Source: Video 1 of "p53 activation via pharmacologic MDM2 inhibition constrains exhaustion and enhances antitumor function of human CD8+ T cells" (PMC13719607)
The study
The authors activate naïve human CD8+ T cells with anti-CD3, anti-CD28 and IL-2, with or without 1 µM Navtemadlin, an inhibitor of MDM2 (the negative regulator of p53). On day 2 the cells receive a T-cell receptor against the tumour antigen MAGE-A4. On day 6 they are rinsed and placed with tumour cells in fresh medium without IL-2 or added drug.

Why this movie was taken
It appears to be one well of the tumour-killing assay. MAGE-A4-positive M407 human melanoma cells carry a nuclear red fluorescent protein (red); the T cells have no stated fluorescent label and would be seen only in the grey transmitted-light image. Single panel, Incucyte S3, one picture every 2 h for 160 h, which fits the frame count; no clock is printed. Field 0.67 x 0.67 mm; scale bar 100, presumably µm. Neither file nor frames say whether these T cells had Navtemadlin, or which effector-to-target ratio (1:1, 1:5 or 1:10) was used.

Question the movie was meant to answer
What happens to the red tumour cells, and to the unlabelled cells around them, over the co-culture?

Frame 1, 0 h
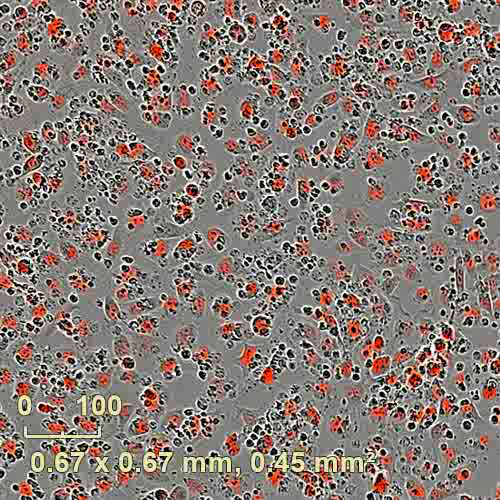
Two human cell populations share this well: adherent M407 melanoma cells, marked by a nuclear fluorescent protein, and CD8+ T cells carrying a receptor for MAGE-A4. The receptor recognises a MAGE-A4 peptide on the melanoma cell's HLA. In other work, that contact makes a T cell stop, form a synapse and release perforin and granzymes, so the target dies by apoptosis; cytokines such as interferon-γ and T-cell division can follow. The assay sets killing and T-cell persistence, without added IL-2, against tumour growth. Loss of labelled nuclei would report tumour loss, and their increase, growth.

At the first image the two populations are already in close contact. Small round unlabelled cells, about 10 µm across and most likely T cells, clearly outnumber the labelled nuclei and crowd around many of them in rosettes, suggesting that target engagement began before or during the first scan, although settling onto adherent cells could contribute. Most tumour cells still hold their nuclear label, and some remain spread or spindle-shaped. A few are rounded with sharp halos, which could mean early injury, mitosis or incomplete attachment. Fine granular material among the clusters may be debris from dead cells, but one frame cannot show whether killing has begun.

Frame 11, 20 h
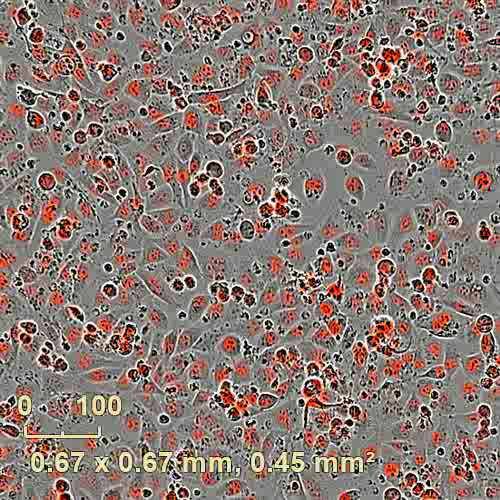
The melanoma cells are already gaining ground while the dense T-cell rosettes break up. Labelled nuclei increase by roughly a third between 0 and 20 h, with most of the rise after about 14 h, and many now sit in flat, polygonal or spindle-shaped cells that have closed much of the bare space. Division is the simplest source of new nuclei; attachment and spreading help the cells fill the gaps, and make incomplete attachment a likelier reason for some of the rounding at 0 h.

Small round unlabelled cells thin out from the first hours, by about a third by 20 h. T cells may have died without IL-2, detached after serial contacts, or crawled beneath or flattened among the tumour cells, where they are hard to see.

Some cells are dying. At 12–14 h a few swell into thin-walled, clear, unlabelled ghosts up to about 35 µm across, as expected when the membrane fails, and from about 10 h rounded labelled cells gather in bright, lumpy clusters with dark granules, which could mix apoptotic targets with loose or mitotic cells. T-cell hits could cause these deaths, but none was seen being delivered. In other human melanoma co-cultures, 60–70% or more of single contacts leave the target alive (PMC8410835), so early rosettes without net tumour loss are not surprising.

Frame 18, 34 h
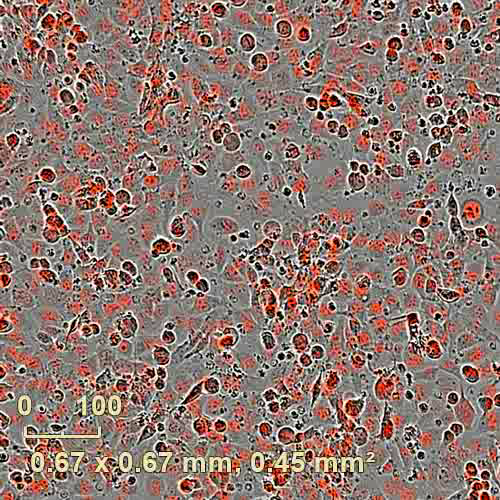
The melanoma population is still gaining ground: labelled nuclei are about a third more numerous than at 20 h and closer together, in a nearly continuous sheet with few bare gaps. Division drives much of this. At 26 and 28 h large rounded cells carry a straight bar across the middle, as expected of chromosomes on a metaphase plate, and smooth rounded cells and tight pairs of similar size recur across the sheet, although at 2 h spacing most cannot be followed through division.

Death continues alongside. Rounded labelled cells pile into lumpy clusters, the largest building up by about 30–32 h and looking looser and more granular by 34 h. Some may be dying targets, others loosely attached dividing cells swept together. One swollen, pale cell with a thin clear rim, granular contents and little label, about 30–35 µm across, can probably be followed from 24 to 30 h and is breaking down by 32 h. It has no bar, so membrane failure, perhaps after apoptosis, fits better than mitosis.

Small unlabelled cells remain scattered, with no clear rosettes or expanding T-cell colonies. T-cell pressure therefore appears too weak or too local to offset tumour growth, though T cells hidden among the tumour cells cannot be counted.

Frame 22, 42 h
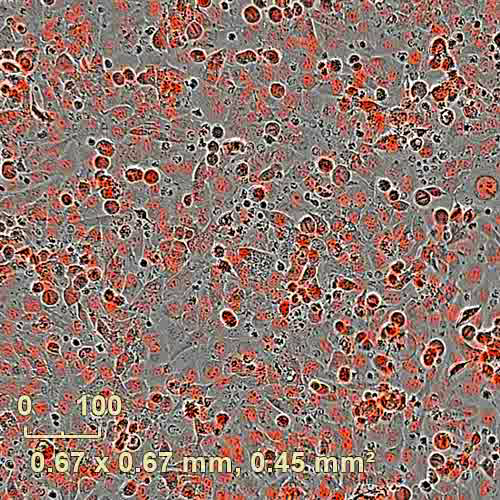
The melanoma cells keep dividing and their number is still rising. Several large, smooth, rounded cells carry a straight dark bar across the middle, at 36, 38, 40 and 42 h in different cells, as expected of chromosomes aligned on a metaphase plate. Their label is faint and spread through the cell, probably because nuclear protein escapes once the envelope breaks down. Labelled nuclei increase by about a tenth since 34 h, to roughly twice the number at 0 h, so the population has taken about 40 h for its first net doubling despite the T cells.

Death or detachment continues in patches. The large central cluster loosens and shrinks, while another labelled cluster assembles by 36 h in the neighbouring sheet and persists as a compact, lumpy mass. Coarse, label-poor granular patches by 40–42 h probably mark disintegrated cells. T-cell killing could account for these losses, but crowding or spontaneous death could too.

Small unlabelled cells stay scattered without rosettes and are still thinning out, so sustained T-cell attack or expansion is not evident.

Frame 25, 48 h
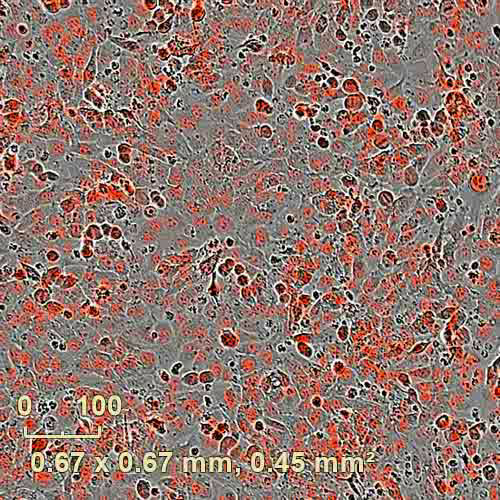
The melanoma sheet is still absorbing its losses. Dense labelled nuclei fill most of the field, with no clear net decline, and division continues: rounded cells with metaphase-like bars appear at 46 and 48 h.

The compact cluster I noted in the neighbouring sheet flattens by 44 h, and by 46–48 h its place is occupied by closely packed, spread labelled cells. The mass at the adjoining edge also thins. Some clustered cells may therefore have been viable and reattached or spread, although dead cells drifting away from an intact layer beneath would look similar. Lumpy clusters alone are thus a weaker sign of killing than I suggested earlier.

Death still occurs in single cells: one label-poor cell near the centre of the sheet is broken into bubble-like fragments at 46–48 h, as expected of late apoptosis. Small unlabelled cells form only loose groups among the tumour cells, without persistent rosettes, so the frames cannot tie this death to T-cell attack.

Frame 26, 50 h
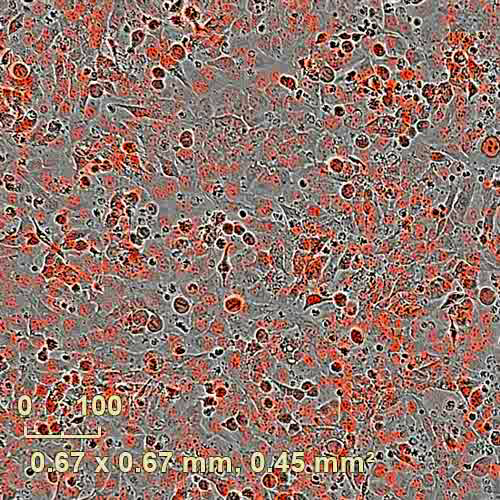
The melanoma sheet is still cycling, and its overall balance has not visibly changed. The whole field is offset since 48 h, so most apparent displacement is not migration. Near the centre, a smooth, label-poor rounded cell now shows a straight bar, as expected of metaphase. A nearby rounded, labelled cell shows a similar bar, less clearly. Dense nuclei and spread cells still surround them, without an obvious net gain or loss.

Some rounded cells persist rather than resolving: after allowing for the offset, a short row of them by the central cluster looks much the same. They may be loosely attached or injured, as one quick mitosis would be expected to move on. The bubbling, label-poor cell also remains as a remnant, so some visible death is left over from earlier rather than new.

Small unlabelled cells, probably T cells, stay in loose groups beside tumour cells, with no new rosettes or clear expansion. Local killing remains possible, but the sheet continues to withstand it.

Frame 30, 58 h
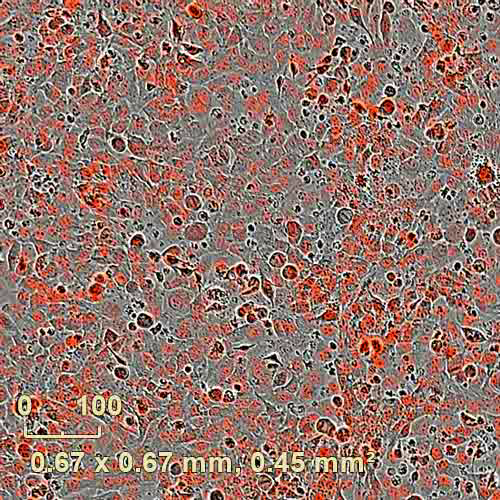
The melanoma sheet is still growing slowly, with about a tenth more labelled nuclei than at 48 h, but one death can now be followed. A large, rounded, brightly labelled cell in the right-hand part of the sheet keeps its smooth outline from 50 to 56 h, as it has done since at least 32 h. Its label stays inside one large nucleus with several dark, nucleolus-like spots, and no bar ever forms, so it is not a cell stalled in mitosis, where the envelope would be open and the label spread through the cell. An enlarged, non-dividing, perhaps polyploid cell fits better. The cell is narrower by 56 h, about 25 µm against about 33 µm at 40 h. By 58 h it has become a dark, lumpy, labelled core ringed by fine granules, as expected of apoptosis with blebbing and fragmentation. No T-cell rosette precedes the collapse and most of the granules look too small to be T cells, but a T-cell hit within the 2 h gap remains possible.

Elsewhere, smooth rounded cells still appear, some with bar-like contents, so division continues. Granular remnants remain scattered between cells. Small unlabelled cells stay sparse or loosely grouped, so T-cell expansion or coordinated attack is still not evident.

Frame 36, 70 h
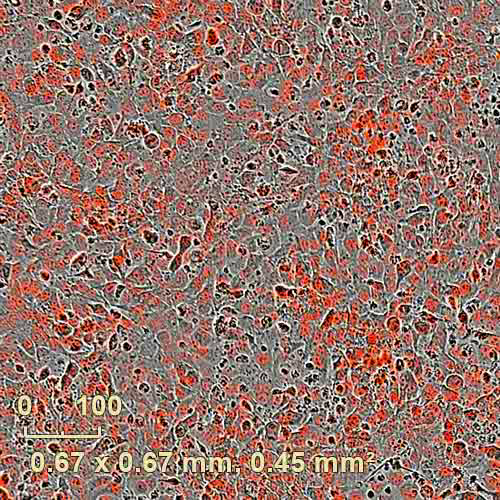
Melanoma growth reaches its ceiling in this interval. Labelled nuclei rise until about 60–66 h, to roughly two and a half times their number at 0 h, and then stop increasing. By 70 h they lie close together in smaller-looking or narrower cells over most of the field, with few bare gaps. Crowding and overlap make the count approximate, but the labelled area levels off at the same time.

Large, smooth rounded cells, including a central group, are conspicuous at 58–62 h but fewer from 64 h and sparse by 70 h. Some probably divided and respread, while others died or detached. Fewer of them as growth levels off fits crowding or nutrient depletion slowing entry into mitosis, but a passing cluster of divisions would look similar, and rising death would also flatten the curve. The brightly labelled knot in the lower right part of the sheet persists to 68 h, then loosens among labelled neighbours by 70 h, so it leaves no obvious hole.

Granular, label-poor remnants still lie between cells, so death continues or its debris lingers. Small unlabelled cells form only loose groups, without rosettes or clear expansion, so sustained T-cell control remains unsupported.

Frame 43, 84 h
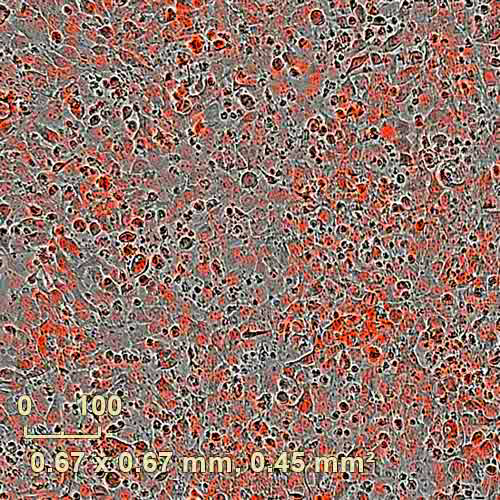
The balance in the well may be starting to shift: small, round, dark-centred cells become more numerous and widespread between 70 and 84 h, clearly so by 80 h. Many lack obvious label, are roughly 10–15 µm across and sit in loose groups or short chains among the tumour cells. They could be T cells dividing after antigen contact, perhaps sustained by their own IL-2, or T cells returning to view on top of a crowded sheet. Others have labelled centres and are more likely melanoma cells that have rounded up or shrunk while dying, so the increase is not purely T-cell expansion.

The melanoma sheet remains extensive, but flat and spindle-shaped outlines are harder to trace by 84 h, which fits injury, crowding or overlying cells. Labelled nuclei show no clear collapse. Large rounded cells recur from 72 h, weakening my suggestion that mitotic entry was slowing; the labelled knot in the lower right part of the sheet also persists rather than dispersing.

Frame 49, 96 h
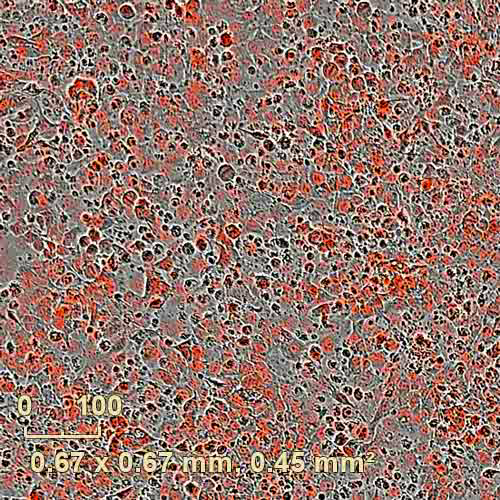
The small-cell population I noted by 84 h is lasting and becoming more widespread. Small, round, dark-centred cells without obvious label are present at every time point, and by 96 h loose groups of them occupy most regions, including a persistent group just above the labelled knot. Twelve hours of persistence argues against a brief settling event and makes T-cell accumulation, probably including division driven by antigen and self-made IL-2, more plausible. Shrunken melanoma cells that have lost their nuclear label could look similar, and crowding still prevents a reliable count.

The melanoma cells are not yet collapsing. Labelled nuclei remain abundant and the knot persists; the field offset by 96 h explains its apparent move. More labelled cells now look rounded, and fewer flat outlines can be traced, as expected of injury or loosening adhesion. Some large round cells still contain bar-like material, so tumour division probably continues. The balance is contested rather than clearly tipped towards T-cell control.

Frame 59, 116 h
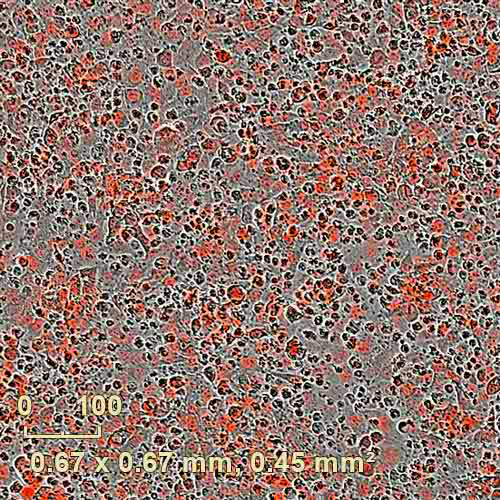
The balance is now moving toward the small-cell population. Small, round, dark-centred cells without obvious label increase by about a third between 96 and 116 h, continuing the rise under way for more than a day, and by 116 h they cover nearly the whole field, often in contact with each other and with labelled cells. So long and gradual a rise, in all regions, fits T cells dividing after antigen contact better than settling, with self-made IL-2 a possible support. No single division can be followed, and shrunken melanoma cells that have lost their label may still contribute.

The melanoma population is probably losing ground. Labelled nuclei fall by about an eighth, and the label also shrinks modestly in the spaces between the overlying cells, so masking does not explain all of it. The loss is clearest just below the labelled knot, where from about 100 h the sheet thins to a smoother patch with few nuclei; its label drops by about a third by 116 h while small cells move in. In other melanoma co-cultures, killing depends on several T-cell hits close together and so on local T-cell density (PMC8410835), which would suit losses that follow crowding. Many labelled nuclei remain, including the knot. Bar-containing round cells at 102 h, and large round cells at 110–112 h, suggest that some tumour cells still divide.

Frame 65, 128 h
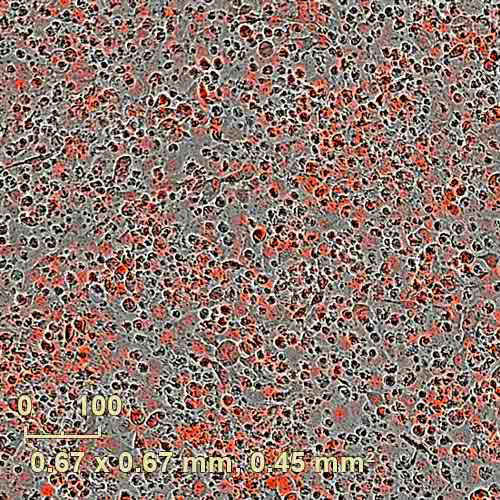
The small-cell population is still growing, more slowly, and the melanoma cells continue to lose ground. Small, round, dark-centred cells without obvious label crowd nearly every region and increase by about a sixth between 116 and 128 h. T-cell division may be slowing, or partly offset by death, as antigen, nutrients or self-made IL-2 become limiting, although crowding would also hide growth. Labelled nuclei fall by about an eighth over the same 12 h.

The labelled knot, which had lasted more than two days, stays broad until about 120 h, narrows by 124–126 h and at 128 h is only a loose group of labelled cells at the same place. Killing with detachment would explain the thinning, but the cells could also have spread apart. One death is clearer: a large cell near the centre of the sheet, with its label clumped to one side, keeps its outline to 120 h, breaks into granules around a bright labelled remnant by 122 h and is gone by 124 h, as expected of apoptosis.

Labelled cells remain abundant and patchy, including large, smooth round ones at 128 h that may be dividing or injured. Some spindle-shaped cells with long processes also remain, so adhesion is not lost everywhere and the tumour is not cleared.

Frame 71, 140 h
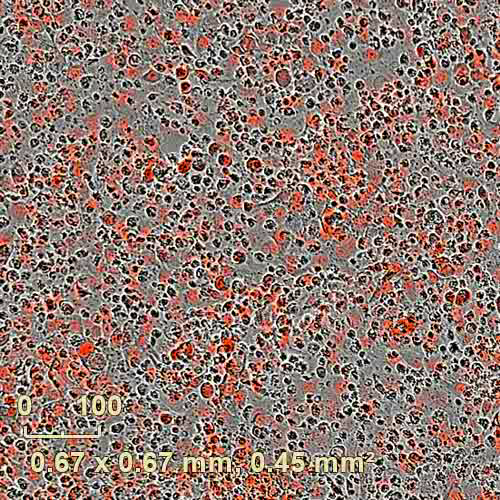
The contest is now close to a standstill: small cells stay abundant, and the melanoma cells are depleted locally rather than cleared. Small, round, dark-centred cells without obvious label remain at high density, with little further rise, so T-cell division, if still under way, is probably offset by death or hidden by crowding. Labelled nuclei stay at nearly the same number as at 128 h, while the labelled area shrinks by less than a tenth. In the upper part of the sheet, small smooth spaces are more evident by 138–140 h, with rounded, strongly labelled cells beside one of them. Killing and detachment would open such spaces, but loose cells shifting would too.

The labelled knot was not eliminated. Labelled cells regroup at its site by 130 h, form a compact, then elongated clump by 132–136 h and look looser by 140 h. The knot therefore loosened at 124–128 h without all its cells being lost, which weakens the case that T cells had destroyed it. Its lumpy contents could be dying cells drawn together or a viable aggregate. The field is offset at 140 h, so its last apparent move is not migration. Labelled cells persist throughout, including occasional large round ones, so the T cells have not achieved clearance.

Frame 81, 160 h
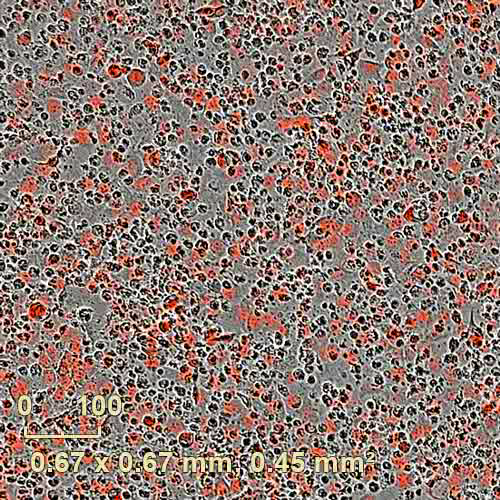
The melanoma cells lose more ground in this last interval, gradually rather than in a burst: labelled nuclei fall by about a fifth between 140 and 160 h. The dense labelled patch right of centre thins from about 146–150 h and is mostly separate labelled cells and small groups by 160 h, while the elongated clump at the old knot is no longer distinct. Continuing T-cell killing and detachment would explain this; dispersal, fading label or masking by overlying cells could contribute.

Small, round, dark-centred cells without obvious label still fill the field and become slightly denser, by about a tenth. Their lasting density fits antigen-driven T cells persisting without added IL-2, although dying melanoma cells that lost their label remain possible members.

Some tumour cells hold out: a few stretched or angular cells still adhere, and a large, round labelled cell on the left seems to persist from 154 h. About half the peak number of labelled nuclei, still somewhat more than at the start, can be made out at the end. The well ends with delayed, incomplete tumour control. This movie alone cannot show whether Navtemadlin was involved.

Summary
MAGE-A4-specific CD8+ T cells and melanoma cells compete in this well: T cells are expected to kill targets on contact and divide after antigen recognition, while tumour cells grow to replace losses. At 0 h, small unlabelled cells, most likely T cells, crowd the labelled tumour nuclei in rosettes. By 20 h the rosettes have gone and the small cells have thinned by about a third, so they may have died, detached or become hidden. The melanoma cells spread and divide, with metaphase-like bars seen from 26 h; labelled nuclei roughly double by about 40 h and peak near two and a half times the starting number at about 60–66 h. Scattered deaths do not offset this growth. From about 76–80 h small round unlabelled cells accumulate, and they cover nearly the whole field by 116 h, most simply through antigen-driven T-cell division. The tumour stops growing before this rise is clear, and its label declines mainly after about 96–100 h: a patch of sheet thins below a labelled knot, the label turns patchy and spread outlines become scarce. At 160 h the small cells are at their densest and about half the peak number of labelled nuclei remain: control is late and incomplete.

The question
The movie answers partly. The labelled melanoma cells expand (0, 42 and 64 h), level off, then decline gradually (about 100 to 160 h) without being cleared. The unlabelled small cells start abundant, become sparse by about 42–64 h, then rise from about 76–80 h to fill the field at 116 and 160 h. The timing fits T-cell accumulation followed by tumour killing, but does not prove it: the small cells carry no identity marker, no T-cell division or T-cell kill was followed, and overlying cells mask some of the tumour label, although the label also falls in the spaces between them. The paper's other movie, with similar starting numbers and no stated condition, shows a different course: small cells increase from about 24–40 h, labelled nuclei never expand much, and they fall to less than half. Early tumour control thus goes with early small-cell accumulation in these two wells. With treatment and effector-to-target ratio unknown and no T-cell-free control, neither movie says anything about Navtemadlin.

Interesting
First, the small cells dip and then rebound after roughly three days, and tumour decline follows only when they are dense. A few surviving T cells may have expanded on antigen, although T cells could also have been hidden; in other melanoma co-cultures killing needs several hits close together, so it depends on T-cell density (PMC8410835). I am confident of the visible pattern, moderately of the cause. Labelling T cells with a stable fluorescent protein and a division dye, with antigen-negative targets as a control, would test it.

Second, a large rounded melanoma cell kept an intact-looking labelled nucleus with nucleolus-like spots from at least 32 h to 56 h, then fragmented by 58 h without a visible rosette. This argues against death from mitotic arrest; it may have been an enlarged, non-dividing cell that died on its own or after an unseen T-cell hit. I am confident of the course, not of the cause, from one cell. Imaging every few minutes with calcium and caspase reporters, with and without T cells, would separate these.

Third, some labelled cells still adhere at 160 h among dense small cells, and a labelled knot loosened at 124–128 h yet regrouped at the same place by 130–136 h. Survivors may have lost MAGE-A4 or HLA, or the T cells may be exhausted. Their persistence is clear; the cause is a guess. Sorting survivors, measuring both molecules and rechallenging them with fresh T cells would decide.

